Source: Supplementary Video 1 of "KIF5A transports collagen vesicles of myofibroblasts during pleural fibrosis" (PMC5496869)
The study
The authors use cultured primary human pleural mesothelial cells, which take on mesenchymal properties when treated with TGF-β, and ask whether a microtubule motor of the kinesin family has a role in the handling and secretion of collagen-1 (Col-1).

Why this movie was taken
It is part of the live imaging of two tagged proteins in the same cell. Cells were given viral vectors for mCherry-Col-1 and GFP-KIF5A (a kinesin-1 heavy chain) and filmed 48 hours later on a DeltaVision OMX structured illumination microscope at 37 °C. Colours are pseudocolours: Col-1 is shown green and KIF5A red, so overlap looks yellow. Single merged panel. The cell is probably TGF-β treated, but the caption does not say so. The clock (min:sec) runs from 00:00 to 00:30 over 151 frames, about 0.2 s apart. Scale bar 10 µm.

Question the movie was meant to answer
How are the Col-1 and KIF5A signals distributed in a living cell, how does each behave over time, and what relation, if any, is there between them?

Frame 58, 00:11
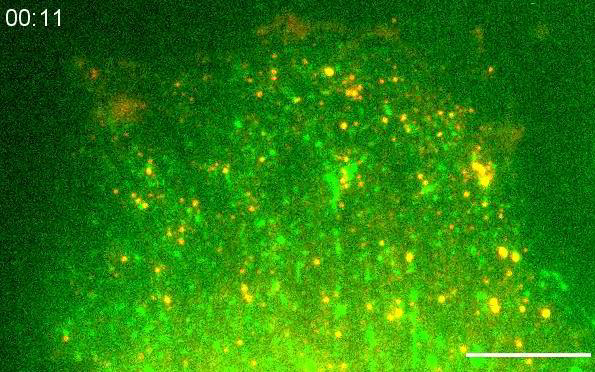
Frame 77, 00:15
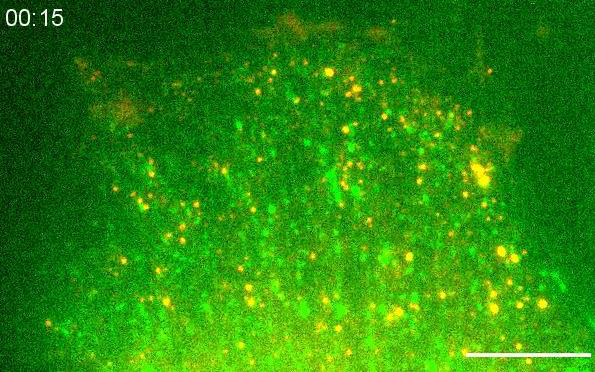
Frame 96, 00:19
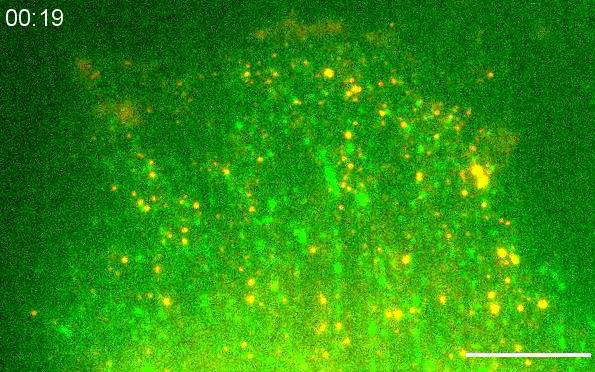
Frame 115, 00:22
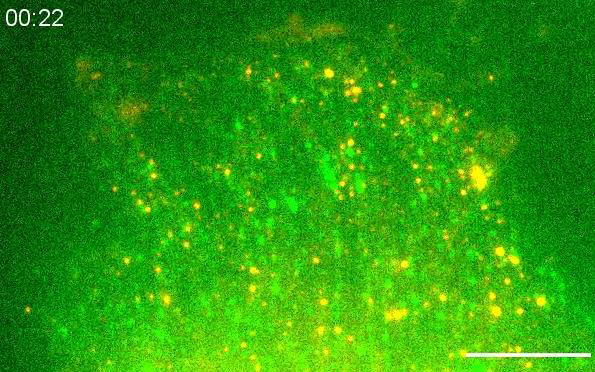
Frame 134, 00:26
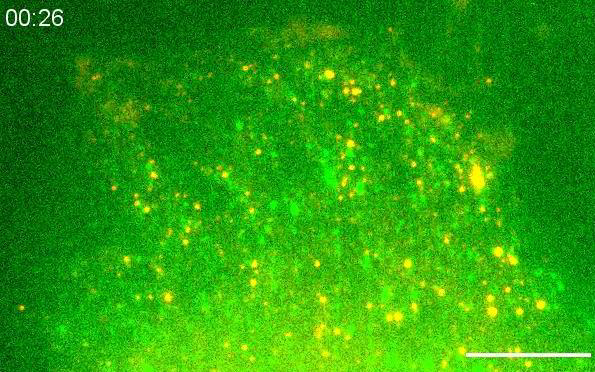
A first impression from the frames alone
The fastest collagen carrier runs outward at about 3 µm/s with no visible KIF5A, after first slipping backward. A compact Col-1 body slips back about 2 µm. It then covers about 6 µm outward between about 00:17 and 00:19, slows, and parks by 00:22. The nearest KIF5A spot, about 1 µm away, does not follow it. This is faster than the notes expect for kinesin-1, and its backward slip suggests opposing motors or release of a stretched tether. By inference, the large fast Col-1 carriers may use another kinesin, or dynein on reversed microtubules, while KIF5A acts on smaller carriers. Too few tagged motors to detect, or untagged KIF5, could also explain the missing signal.

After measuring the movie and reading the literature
Fast collagen carrier without visible KIF5A, already reported
One large collagen-filled body in this cell slips back and then runs outward at about 3 µm/s with no visible KIF5A motor on it, but another runs inward just as fast, the paper already marks the outward track with an arrow, and similar fast secretory carriers are known.

Collagen-1 travels to the cell edge in carriers that the paper says are pulled by the kinesin-1 motor KIF5A. The first reader picked one large carrier that ran outward fast with no KIF5A, and called it the fastest.

What cannot be tested comes first: no motor was perturbed, no microtubules were labelled, and only a compressed merge is available. The motor therefore stays unknown.

The 'fastest' claim does not hold. Another Col-1 body ran inward at 3.8 µm/s in frames 34-42, against an 8-frame maximum of 3.5 µm/s for the chosen one. The rest of the observation does hold, for one body. It moved outward 3.7 µm, slipped back 1.3 µm (frames 78-85), ran outward 7.3 µm at 3.1 µm/s (frames 85-97), slowed, and parked by frame 115, as one unbroken line in a kymograph. Drift and lost frames do not explain it.

No KIF5A spot travels with it, in register or displaced, and the neighbouring KIF5A spot stays put. In all, 3 of 3 fast Col-1 bodies measured lack KIF5A above their surroundings. But red is suppressed under bright green, and injection shows that only a spot about as bright as the median punctum would be seen.

The paper's own KIF5A-bearing spot, in the same cell and on the same clock, runs at about 0.6 µm/s. The contrast favours another motor, and Rab6 vesicles above 3 µm/s became readily visible in cells lacking KIF5B, attributed to another kinesin or dynein. Two measurements limit this. My census of KIF5A runs failed its positive control, so fast KIF5A spots are not excluded. And the Fig. 6D scale bars disagree with a 30 s record: read otherwise, the speed is about 1.0-1.4 µm/s, though the text and the published mean of 0.56 µm/s support the clock. A few undetected KIF5A, which the authors prefer, remain possible.

The finding is in the source paper. It reports long-distance Col-1 movement 'with little GFP signal intensity' and discusses both few KIF5A and other kinesins. Laid over the movie, the long green track of Fig. 6C falls on this body's path to within a few pixels, and a Fig. 6B arrow marks it. What is left is a speed and a backward slip for one already-marked carrier. The other movie has no KIF5A channel. Deciding would need raw channels, many large carriers, and loss of KIF5A, KIF5B, kinesin-3 and dynein in turn.

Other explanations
1. Few tagged KIF5A, or untagged KIF5A/KIF5B/KIF5C: about 30%. For: preferred by the authors; about 1-2 KIF5B dimers per Rab6 vesicle; dim puncta are below my limit. Against: 3-4 µm/s is far above 0.79 µm/s in vitro and the 1.20 µm/s slower population, unless the clock is wrong.
2. Clock error inflates absolute speed: about 15%. For: the movie's 151 frames reproduce Fig. 6D, but its bars do not fit 30 s. Time runs horizontally while the caption calls the horizontal bar 2 µm; reading it as 10 s gives about 69 s, and reading the vertical bar as 10 s along the time axis gives about 98 s, so speed would be about 1.0-1.4 µm/s. Against: text says 30 second movie; the clock-based run speed matches the published mean.
3. Recoil of a stretched tether: about 5%. For: backward slip, then fast start and slowing. Against: fast over 7 µm; inward bodies move as fast; no tether seen.
4. Two bodies joined, drift or lost frames: under 2%.

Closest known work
PMC5496869 (opened), the source: same cell, same track, same two main explanations; gives no speed or backslip for it.
PMC7710357 (opened in passages), nearest independent result: Rab6 secretory vesicles in HeLa, control populations 1.20 and 1.71 µm/s, runs above 3 µm/s rare in control and readily found without KIF5B, dynein or another kinesin proposed. Same kind of event with genetic evidence; differs in cargo and cell type.
PMC6605799 (opened in passages): KIF5B siRNA slows ColX-, CD59- and TNFα-positive post-Golgi vesicles; no fast kinesin-1-free carrier in the passages read.
PMC11930776, PMC10511052, PMC6310809: search openings only; live ER-to-Golgi procollagen transport or ER export.
Left as new: only a speed and backward slip for one already-marked carrier.

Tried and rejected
First tracker was capped at about 3.6 µm/s by its search radius, and the Viterbi path jumped to static neighbours; replaced by a check.
Motion-filter census: close to its shuffled control in the main movie, saturated in the other; not used to count.
Census of KIF5A runs: 0 of 700 red tracks reached 2 µm/s (35 reached 1 µm/s), but the shuffled control gave 51 of 444 above 1 µm/s and 24 above 2, and synthetic red spots on the body's path were recovered for at most 8 of 12 fast frames, usually 1-5. The null is therefore discarded.
A check candidates B and D were not followed reliably; C was, and is confirmed by eye.
Duplicates, drift, lost frames and channel lag tested and rejected.

